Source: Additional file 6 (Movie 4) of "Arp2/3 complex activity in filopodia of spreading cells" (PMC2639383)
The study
The authors let mouse embryonic fibroblasts attach and spread on fibronectin-coated coverslips, and study the actin-based protrusions the cells make (thin filopodia and broad, sheet-like lamellipodia) and the Arp2/3 complex, which nucleates branched actin filaments.

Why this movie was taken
It follows the Arp2/3 complex and actin over time in live cells. It is a cropped region of the preceding movie. Cells otherwise untreated were transiently transfected with GFP-tagged p21-arc, a subunit of the Arp2/3 complex (apparently shown in green), and mRFP-tagged actin (apparently red), which was included to show where filopodia are. Low-expressing cells were chosen and filmed after 60 minutes of spreading. Single merged panel. White arrowheads were added by the authors. For the parent movie, frames were captured every 10 s; this movie plays at 5 frames per second. No clock or scale bar is printed in the frames seen.

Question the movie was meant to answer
Where is the Arp2/3 complex relative to actin in the cell's protrusions, and how does its distribution behave over time?

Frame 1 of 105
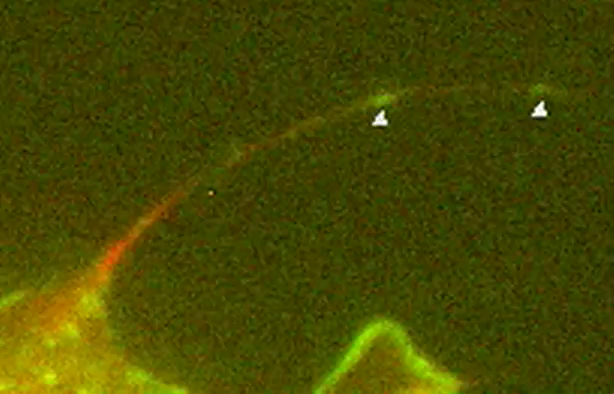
The fibroblast is building two kinds of actin protrusion, and the tagged Arp2/3 subunit p21-arc lets us compare them. Arp2/3 binds the side of an existing filament and starts a new branch. In other motile cells, activators at the membrane (the WAVE complex, downstream of Rac) confine this to the lamellipodial edge, where the dense branched network pushes the membrane forward. Filopodia are classically bundles of parallel, unbranched filaments, so whether Arp2/3 is present in them, and what it does there, is the open question.

In this frame the broad protrusion fits the standard picture: p21-arc forms a continuous narrow band along its curved margin, with relatively more actin behind, as expected if nucleation is concentrated at the edge. The other protrusion is a long, curved, filopodium-like process rising from a tapered corner of the cell. Actin dominates its base, consistent with a bundle rooted in the cell body, and fades outward, probably because fewer filaments reach that far. Along its distal part, p21-arc sits in two discrete foci, marked by the authors. These could be small sites of branching, complexes in transit, or local swellings holding more cytoplasm; one frame cannot separate these. p21-arc also forms patches within the cell body.

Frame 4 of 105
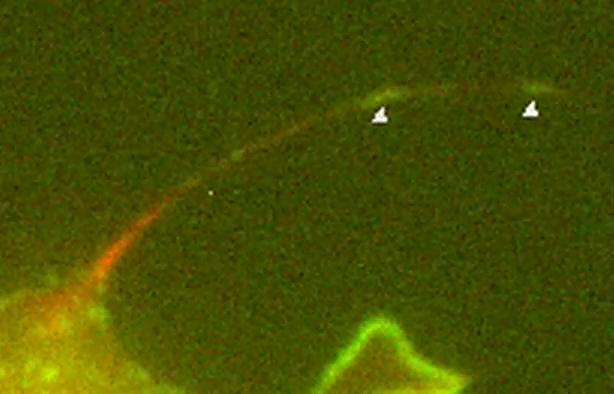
The p21-arc foci in the filopodium persist as distinct accumulations for about half a minute, if the parent movie's 10 s interval applies. That argues against chance clusters of freely diffusing complex, which should disperse within seconds, and suggests that Arp2/3 is bound to filaments or to some other structure there. The inner marked focus stretches along the shaft while its centre barely moves, perhaps as complexes spread along the bundle or a swelling flattens. The outer one may have drifted slightly toward the cell body, but the shift is too small to establish transport. A fainter, unmarked focus nearer the cell also stays roughly in place.

Arp2/3 turns over faster at the cell body: a short p21-arc-rich edge segment beside the filopodium's root fades, while patches at the tapered corner rearrange, leaving one at the margin. The neighbouring lamellipodium keeps its continuous p21-arc rim with little net advance, so Arp2/3 enrichment there does not by itself mean rapid protrusion.

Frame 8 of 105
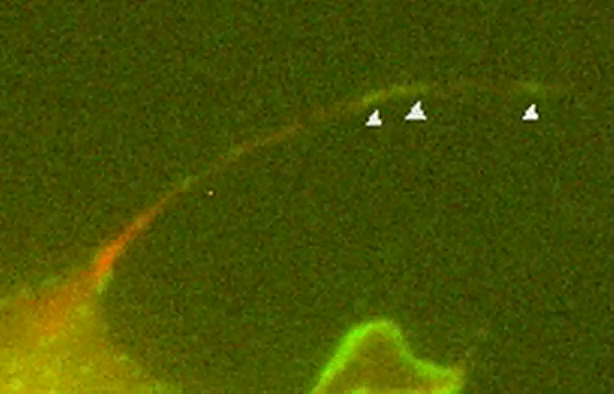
The inner Arp2/3 focus in the filopodium is spreading along the shaft and resolving into two. Over about 40 s, if the 10 s interval holds, p21-arc stretches outward, and from frame 6 the authors mark two accumulations, although weak signal still bridges them. The inner end edges slightly toward the cell as the other appears farther out, so the whole group is not simply riding rearward actin flow. Some complexes may have moved outward or newly bound there; a swelling of cytoplasm dividing remains possible. The outer focus dims but holds its place, so its earlier hint of inward drift does not continue.

Arp2/3 also redistributes at the filopodium's root: the patch at the cell margin fades while a short p21-arc streak appears beside the actin-rich base, through either movement or local assembly. The lamellipodium's pointed front broadens with its p21-arc rim intact, suggesting branching still supports local edge remodelling. A faint, thin process becomes visible at its corner, probably another filopodium.

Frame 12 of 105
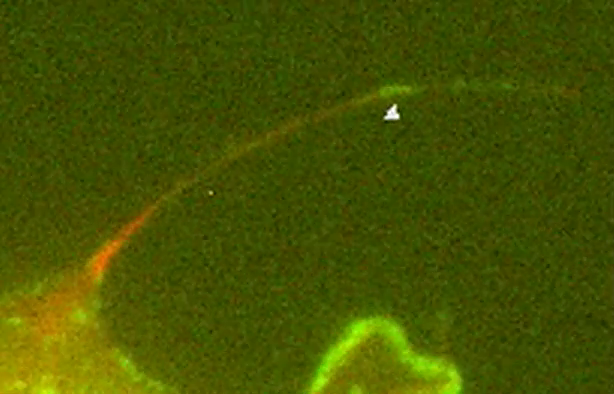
The two inner Arp2/3 accumulations in the filopodium come back together. Over about 40 s, if the 10 s interval holds, their spacing shrinks, the authors' two marks become one, and p21-arc ends as a compact, brighter focus between the earlier positions. The apparent split was therefore transient, which weakens the idea of lasting division. Both complexes sliding together and loss at one end with binding in the middle would fit; one-way rearward flow alone would not. Meanwhile the outer focus disperses into weak, patchy p21-arc along the distal shaft, and the faint focus nearer the cell is no longer distinct, so these accumulations come and go.

Arp2/3 also redistributes at the cell body: the streak beside the filopodium's root strengthens until p21-arc flanks both sides of the actin-rich base at frames 10 and 11, then fades by frame 12, while p21-arc gathers farther along the concave margin, perhaps starting a new branched edge. On the lamellipodium, the indented flank fills outward behind a continuous p21-arc rim, consistent with branching driving local protrusion. The thin process beside it recurs and contains actin, supporting its identity as a filopodium.

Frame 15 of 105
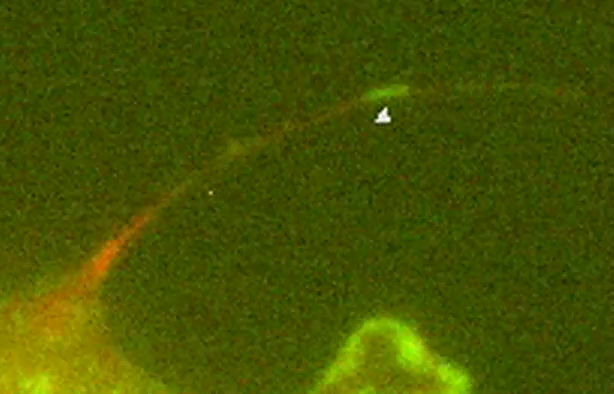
The main Arp2/3 accumulation in the filopodium now holds together and moves slightly toward the cell. From frame 12 to 15, about 30 s if the 10 s interval holds, p21-arc brightens into a short rod whose centre shifts inward, and the authors' mark follows. Slow rearward flow of the actin bundle carrying bound complex would fit, as would net binding at the inner end; the shift is still small. Farther out, the remaining patches fade to weak, diffuse signal, so stability differs between sites on one shaft. A faint bulge containing both markers appears midway down the shaft, at the same place as the faint focus that had become indistinct. That site therefore recurs, perhaps as a local swelling or an attachment rather than specific Arp2/3 recruitment.

The p21-arc along the concave cell margin fades without that edge advancing, so the new branched edge I suggested did not develop. In the lamellipodium, the indented flank continues to fill outward, and p21-arc becomes strongest and broader there by frame 15, consistent with branching concentrated on that side, although softer focus may contribute to the broadening.

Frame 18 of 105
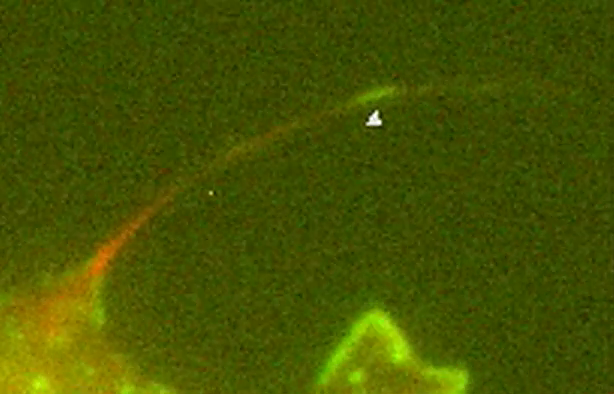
The filopodium's main Arp2/3 accumulation keeps moving toward the cell body. Over frames 15 to 18, about 30 s if the 10 s interval holds, both ends of the p21-arc rod shift inward in small steps while its length changes little. This favours movement as a unit over binding at the inner end alone, and probably means that complex attached to the actin bundle is carried by rearward flow; motor-driven transport or a moving swelling remains possible. The faint bulge midway along the shaft flattens, so it was transient, while actin remains dominant at the base.

At the filopodium's root, p21-arc builds up again in a short streak along the concave margin, which still does not advance. The lamellipodium's front flattens, then becomes pointed by frame 18 as its indented flank draws back, reversing the earlier filling. The p21-arc rim stays continuous but narrows on that flank, partly through sharper focus, so Arp2/3 marks an edge that can both extend and withdraw. A separate p21-arc patch deep behind the rim, faintly present for the previous minute, becomes more distinct.

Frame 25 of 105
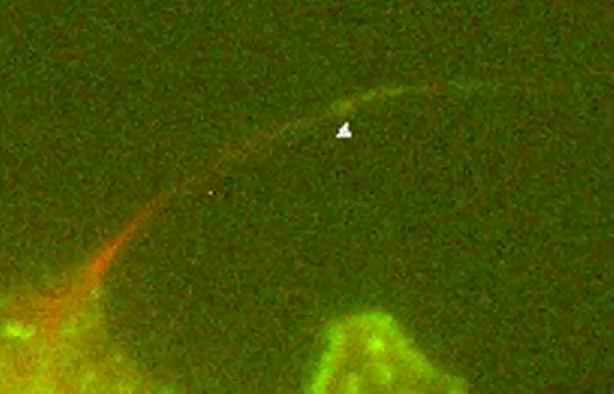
The filopodium's Arp2/3 accumulation loses its compactness while its inner edge continues toward the cell. Over frames 18 to 25, about 70 s if the 10 s interval holds, the p21-arc rod dims and lengthens into a weak streak with faint peaks at its two ends: one nearer the cell and one left farther out, close to where the rod had been. The authors leave it unmarked in frames 23 and 24, then mark the inner end. This weakens the idea of lasting movement as one unit: some complex may ride rearward actin flow while the rest detaches or lags, though new binding at the inner end would look similar. Some dimming comes from softer focus.

The lamellipodium blunts as its shoulder facing the filopodium pushes outward and the opposite flank's notch fills, while its p21-arc rim becomes less distinct. A bright p21-arc patch gathers behind the front from frame 21, either left behind by the remodelling edge or assembled there, perhaps at an endocytic site or small ruffle. At the filopodium's root, the marginal p21-arc streak fades, and a separate bright patch appears within the cell body at frame 24.

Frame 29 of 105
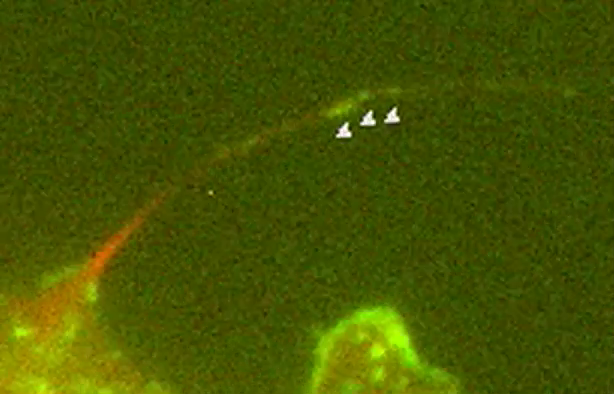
The filopodium's Arp2/3 regroups rather than continuing toward the cell. Over about 40 s, if the 10 s interval holds, the inner p21-arc focus stays in place, tightens by frame 27 and brightens by frame 29, when the authors mark two weaker foci just beyond it. The inward movement has therefore paused, which argues against steady rearward flow alone; local rebinding, or gathering of nearby complex, would fit better. Because frame 29 is also sharper, some foci may have been hidden in the earlier diffuse streak, so its fading need not mean that complex detached.

The lamellipodium's blunt front rounds up, and p21-arc thickens and brightens along the flank facing away from the filopodium as its upper part bulges outward, consistent with renewed branching there. The patch behind the front barely moves, so it is not being swept rearward with the network. At the filopodium's root, the cell-body patch shrinks while p21-arc appears on both margins, flanking the actin-rich base rather than filling it.

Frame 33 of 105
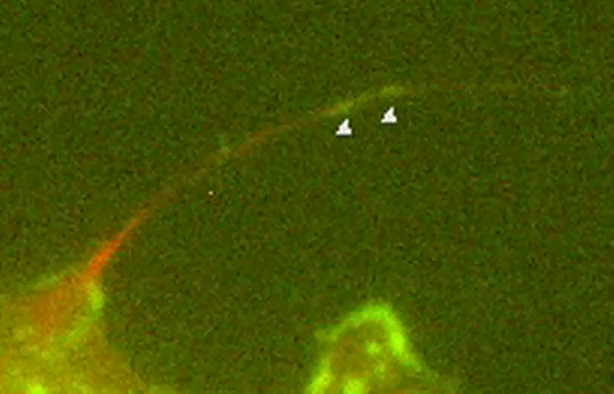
The filopodium's Arp2/3 becomes more evenly shared between two fixed sites on the shaft. Over about 40 s, if the 10 s interval holds, the inner p21-arc focus first stretches into a rod, then dims, while the outer focus brightens almost in place and nearly matches it by frame 32; both are weaker in frame 33, with the inner still slightly the stronger. A weak middle focus, marked in frame 32, links them. Rearward flow would carry complex the other way, so loss at the inner site with new binding farther out fits better; outward transport or shifting cytoplasm remains possible.

At the filopodium's root, p21-arc on the concave margin lengthens from a spot into a streak, again without that edge clearly advancing, while the nearby cell-body patch fades.

The lamellipodium's front flattens, then narrows to a point as the shoulder facing the filopodium withdraws. The thick p21-arc band on its far flank thins, so the branching I suggested there was probably a brief burst. The patch behind the front persists nearly in place.

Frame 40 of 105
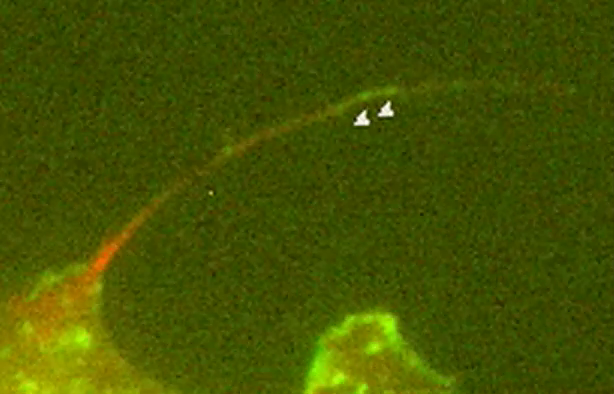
The filopodium's Arp2/3 shifts its balance outward between two fixed sites, then gathers between them. From frame 34 to 39, about 50 s if the 10 s interval holds, the inner p21-arc focus dims while the outer one recovers and becomes the stronger, with neither clearly moving. The authors' marks alternate between the sites, but both keep signal throughout. In frame 40 a new peak lies between them, close to the outer site, and two closely spaced foci are marked. Release at one site and binding at another along a favoured stretch of the bundle fits better than sustained transport, although the sharper focus of frame 40 may reveal signal hidden before. A small p21-arc spot midway along the shaft also persists.

At the filopodium's root, the p21-arc streak on the concave margin fades and a cell-body patch behind it brightens, while the opposite margin gains a ribbon that bulges outward slightly, perhaps a small ruffle built by branching.

The lamellipodium's front draws back slightly and becomes blunt, while the notch facing the filopodium fills. Its thick p21-arc cap resolves into a narrow rim, partly through sharper focus, and p21-arc lines the far flank down to its corner. Arp2/3 thus remains at the edge through both local extension and withdrawal.

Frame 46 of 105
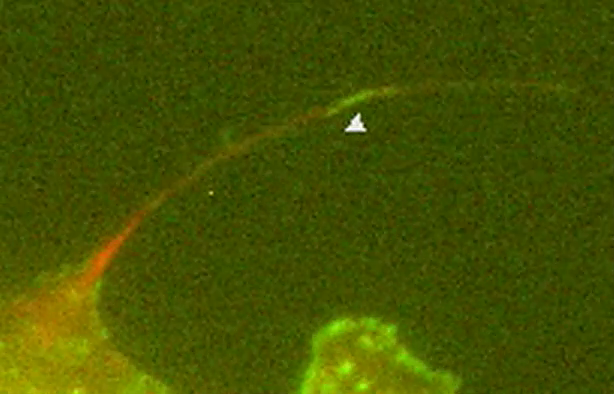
The filopodium's Arp2/3 gathers into one accumulation, pauses, then shifts toward the cell. The two p21-arc foci become a single short rod by frame 41, which stays nearly in place through frame 44. At frame 45 it lengthens inward, and by frame 46 its outer end has lost signal. If the 10 s interval holds, about 30 s of stability precedes a shift over roughly 20 s. Steady rearward flow would not produce this pause; intermittent movement, or inward binding followed by outer release, fits better.

The midshaft p21-arc spot now lies beside the actin shaft rather than on it, perhaps in a small side bud where branching has begun; a membrane swelling or a shaft pulling away from an attachment would look similar.

At the filopodium's root, the outer-margin ribbon weakens and flattens, so its bulge was temporary, and the cell-body patch fades. The lamellipodium's front rounds and draws back slightly as its p21-arc rim dims and becomes beaded, suggesting less uniform nucleation, although softer focus may contribute.

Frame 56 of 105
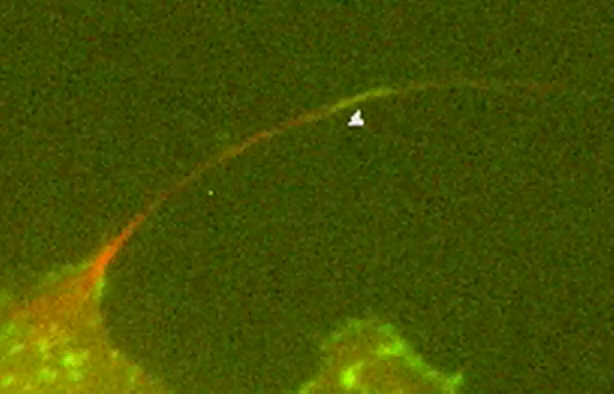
The filopodium's Arp2/3 completes its inward step, then stays put. p21-arc moves a little farther toward the cell until frame 48, tightens into its brightest focus at frame 49, and holds its place through frame 54, about a minute if the 10 s interval holds. It then dims and elongates, partly outward, into a weak streak by frame 56. A second, inner site marked in frame 49 is brief. The inward movement was therefore a short step rather than sustained transport; repeated binding and release along the same favoured stretch fits, although focus may contribute to the dimming. The midshaft p21-arc spot stays in one place clear of the shaft, more like a side bud or an attachment than complex moving on the bundle.

The lamellipodium loses its even p21-arc rim. The flank facing the filopodium slopes inward as its signal weakens, while p21-arc concentrates along the far flank, where an inner patch merges with the edge band. Branching has probably become biased to that side, without clear advance.

In the cell body, scattered p21-arc puncta become more prominent, perhaps endocytic sites or small actin assemblies, and p21-arc again flanks the actin-rich filopodial root.

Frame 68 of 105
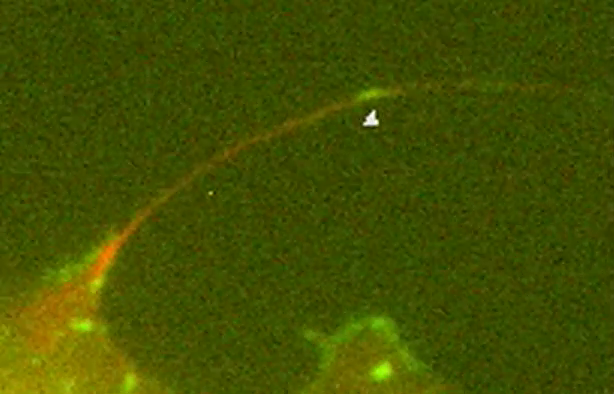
The filopodium's Arp2/3 regathers at the outer part of its favoured stretch, then steps toward the cell as one unit. By frame 57, p21-arc has separated into a bright outer focus, well beyond the place it held before, and a weak inner one. The outward jump is too abrupt for rearward flow and suggests new binding there. The inner focus is lost by frame 60. The survivor holds until about frame 62, shifts inward by frame 65 and then pauses again. The faint actin pattern along the shaft nearer the cell drifts rearward at a similar average pace, which favours complex riding on a moving bundle over a swelling creeping along a fixed one.

In the lamellipodium, the far-flank bias I described does not last: p21-arc returns to a thin rim by frame 60. The far corner flares with p21-arc and actin at frames 57 to 61, then withdraws. A bright patch leaves that flank and moves inward, unlike the stationary patch earlier, perhaps as detached network or an endocytic structure. By frame 68 the opposite flank extends a short p21-arc-containing spike.

At the filopodium's root, the outer-margin ribbon broadens again, while many cell-body puncta fade, leaving a few bright ones.

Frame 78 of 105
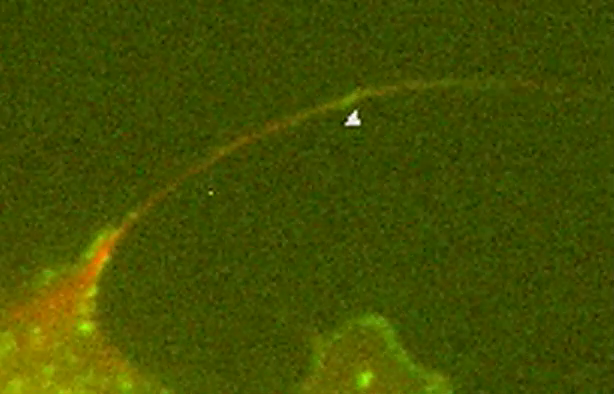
The filopodium's Arp2/3 continues toward the cell, but as a weakening accumulation. The p21-arc focus first lengthens into a rod, changes position little between about frames 71 and 76, and lies slightly farther inward as a faint streak by frame 78. Over the same 100 s or so, if the 10 s interval holds, the faint actin pattern along the shaft nearer the cell also drifts rearward at a similar average pace. Rearward flow of the bundle carrying bound complex, with some released on the way, would explain both the movement and the dimming; bleaching or focus may contribute to the latter.

At the filopodium's root, p21-arc brightens beside the actin bundle by frame 71, joins a lower, nearly stationary patch in a beaded line along the concave margin, then fades, leaving the lower patch brightest. That margin does not advance, so Arp2/3 recruitment there again produces no net protrusion. The opposite ribbon draws in and becomes a narrow streak against the bundle.

In the lamellipodium, the spike gives way to a broader p21-arc-rich bulge at frames 75 and 76, which flattens by frame 78, consistent with a brief burst of branching. The far corner re-extends with p21-arc at its edge, reversing its earlier withdrawal.

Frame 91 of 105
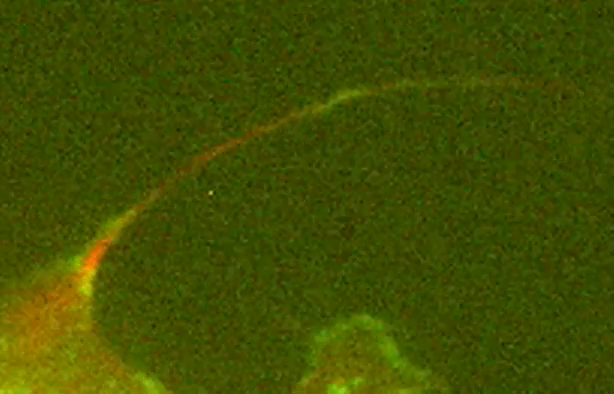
The filopodium's Arp2/3 keeps creeping toward the cell, then spreads into a streak. From frame 78 to 86 the weak p21-arc focus and the authors' mark shift inward, and a fainter outer spot drifts the same way, as does the actin pattern along the shaft. Rearward flow of the bundle carrying both is therefore the likeliest reading. The authors mark nothing in frames 87 to 91, while p21-arc dims and then spreads into an elongated streak, with its peak slightly farther out by frame 91, so complex persists or rebinds in the same stretch rather than clearing.

At the filopodium's root, actin is concentrated in a short, dense segment by frame 82, with p21-arc overlapping its inner end through about frame 89 and extending beyond its outer end. Arp2/3 may therefore help link the bundle to the cell's branched network. The lower marginal patch flickers, then disappears; many cell-body puncta also fade, partly through softer focus.

The lamellipodium broadens toward the filopodium by frame 82 with a thick p21-arc rim, then narrows. At frames 87 and 88 p21-arc gathers into a bright cap on its front, which disperses by frame 91 without lasting advance: another brief, local remodelling cycle.

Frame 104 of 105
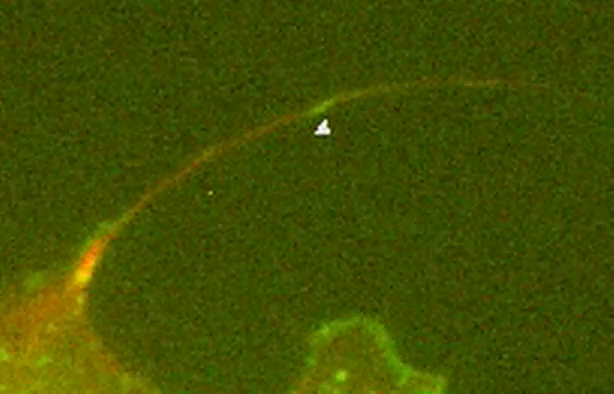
The filopodium's Arp2/3 tightens again at the inner end of its favoured stretch and then largely holds there. By frame 92 the p21-arc streak has contracted to a compact focus, and through frame 104 it varies in length with only small back-and-forth shifts. If the 10 s interval holds, that is about two minutes with little net movement. The drift of the shaft's actin pattern slows over the same period, so the pause fits slower rearward flow as well as local anchoring. Over the whole movie, the accumulation has shifted toward the cell, but not steadily: inward steps alternate with abrupt reappearances farther out, probably combining flow with local binding and release.

At the filopodium's root, p21-arc swells along the outer side of the dense actin segment by frames 93 to 95, then thins, while overlap at its inner end strengthens by frame 102. Farther along the concave margin, p21-arc builds at a different site from the patch that disappeared, is brightest at frames 93 to 95, then fades without the edge advancing.

The lamellipodium keeps its p21-arc rim as the front narrows and rebroadens. Its far corner sharpens into a p21-arc-lined projection, consistent with branching supporting local extension.

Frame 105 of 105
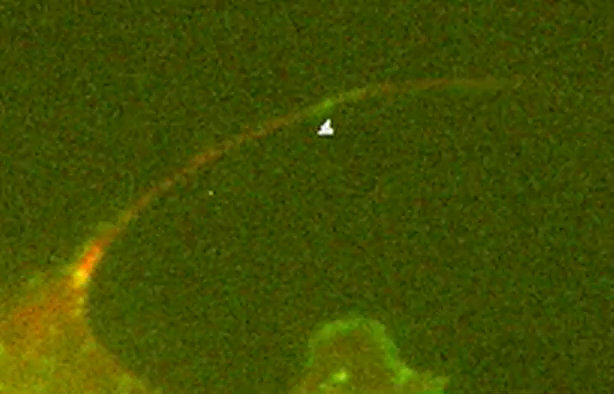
The system does not visibly change over this last interval, about 10 s if the parent movie's timing holds. The filopodium keeps its p21-arc focus at the inner end of the favoured stretch, slightly dimmer and within its earlier back-and-forth range, so the pause continues. p21-arc still overlaps the inner end of the dense actin segment at the root, while the weaker signal along its outer side looks patchier. The lamellipodium keeps its rim, and its apparent thickening is no more than softer focus could produce.

Arp2/3 thus ends the movie with two distributions: a near-continuous rim that persists while the lamellipodium extends and withdraws, and discrete, changing accumulations along an actin-rich filopodium. Their persistence makes free diffusion alone unlikely, and binding to the actin bundle with intermittent rearward movement probably explains them best. Whether this complex nucleates branches there, or partly marks local swellings, cannot be decided from its location alone.

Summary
The fibroblast makes a sheet-like lamellipodium and a long filopodium, and Arp2/3 (reported by p21-arc) is distributed differently in each. The movie spans about 17 minutes if the 10 s interval holds.

In the lamellipodium, p21-arc lines the margin, where Arp2/3 is known from other work to nucleate branched actin. The front repeatedly extends, blunts and withdraws, with little net advance. The rim persists but dims to about half between roughly 6 and 12 min (frames 37–73), while the brightest filopodial focus keeps its intensity until about frame 68, so bleaching alone is unlikely to explain it.

In the filopodium, actin is densest at the root, while p21-arc collects in a few foci farther out. Two are marked at the start. The outer one disperses by about 2 min (frame 12). The inner accumulation follows an irregular saw-tooth: it moves or steps inward (frames 12–27, 45–48, 62–86), but between these episodes it reappears or regathers farther out (frames 30–42 and 56–60). It ends clearly nearer the cell and then largely holds. Probably bound complex rides the bundle inward while some releases and rebinds.

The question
The movie answers this partly. Arp2/3 is clearly enriched at the lamellipodial edge, with relatively more actin behind it (frames 1, 15, 33). It is also present in the filopodium, as discrete foci on a shaft where actin is more continuous (frames 1, 15, 33, 68, 105). Over time the rim persists while remodelling, whereas the foci come and go, merge, and show net inward displacement (compare frames 15, 68 and 105). The actin signal also rises at the foci, by about half as much as p21-arc, the same proportion as in cell-body puncta; spillover between channels, local actin or a swelling could each cause this. One filopodium of one cell is followed closely, with no volume marker. Location alone does not show branching activity, and signal gaps prevent certainty that the same complexes were followed.

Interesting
1. Actin and Arp2/3 move rearward together in the second half. From about frame 57 to 86 the shaft's faint actin pattern drifts toward the cell at a similar pace to the p21-arc focus, and both slow near the end. The root withdraws too, but less than half as far, and the faint outer end does not visibly shorten when frames are averaged, so rearward flow explains this better than whole-filopodium retraction. Fairly sure of the drift; less sure of the tip, which is very dim. Test: photobleached marks on the actin bundle plus a membrane marker.

2. p21-arc regathers within one stretch of shaft, often farther out than it left. This could mark a binding site, a branch or an adhesion. In myosin-X-induced filopodia, Arp2/3 has been reported to move outward along the shaft together with integrin (PMC5651867), so outward transport is also possible. Moderately sure it recurs, unsure why. Test: co-image cortactin, vinculin and a cytoplasmic volume marker; measure exchange by FRAP; inhibit Arp2/3 with CK-666.

3. p21-arc flanks the filopodium's actin-rich root, then overlaps its inner end from about frame 79, most strongly at frames 82–88 and 102–105. Branched network may anchor or feed the bundle. The overlap is visible, the role is a guess. Test: correlative electron microscopy of the root, and filopodial stability after acute Arp2/3 inhibition.

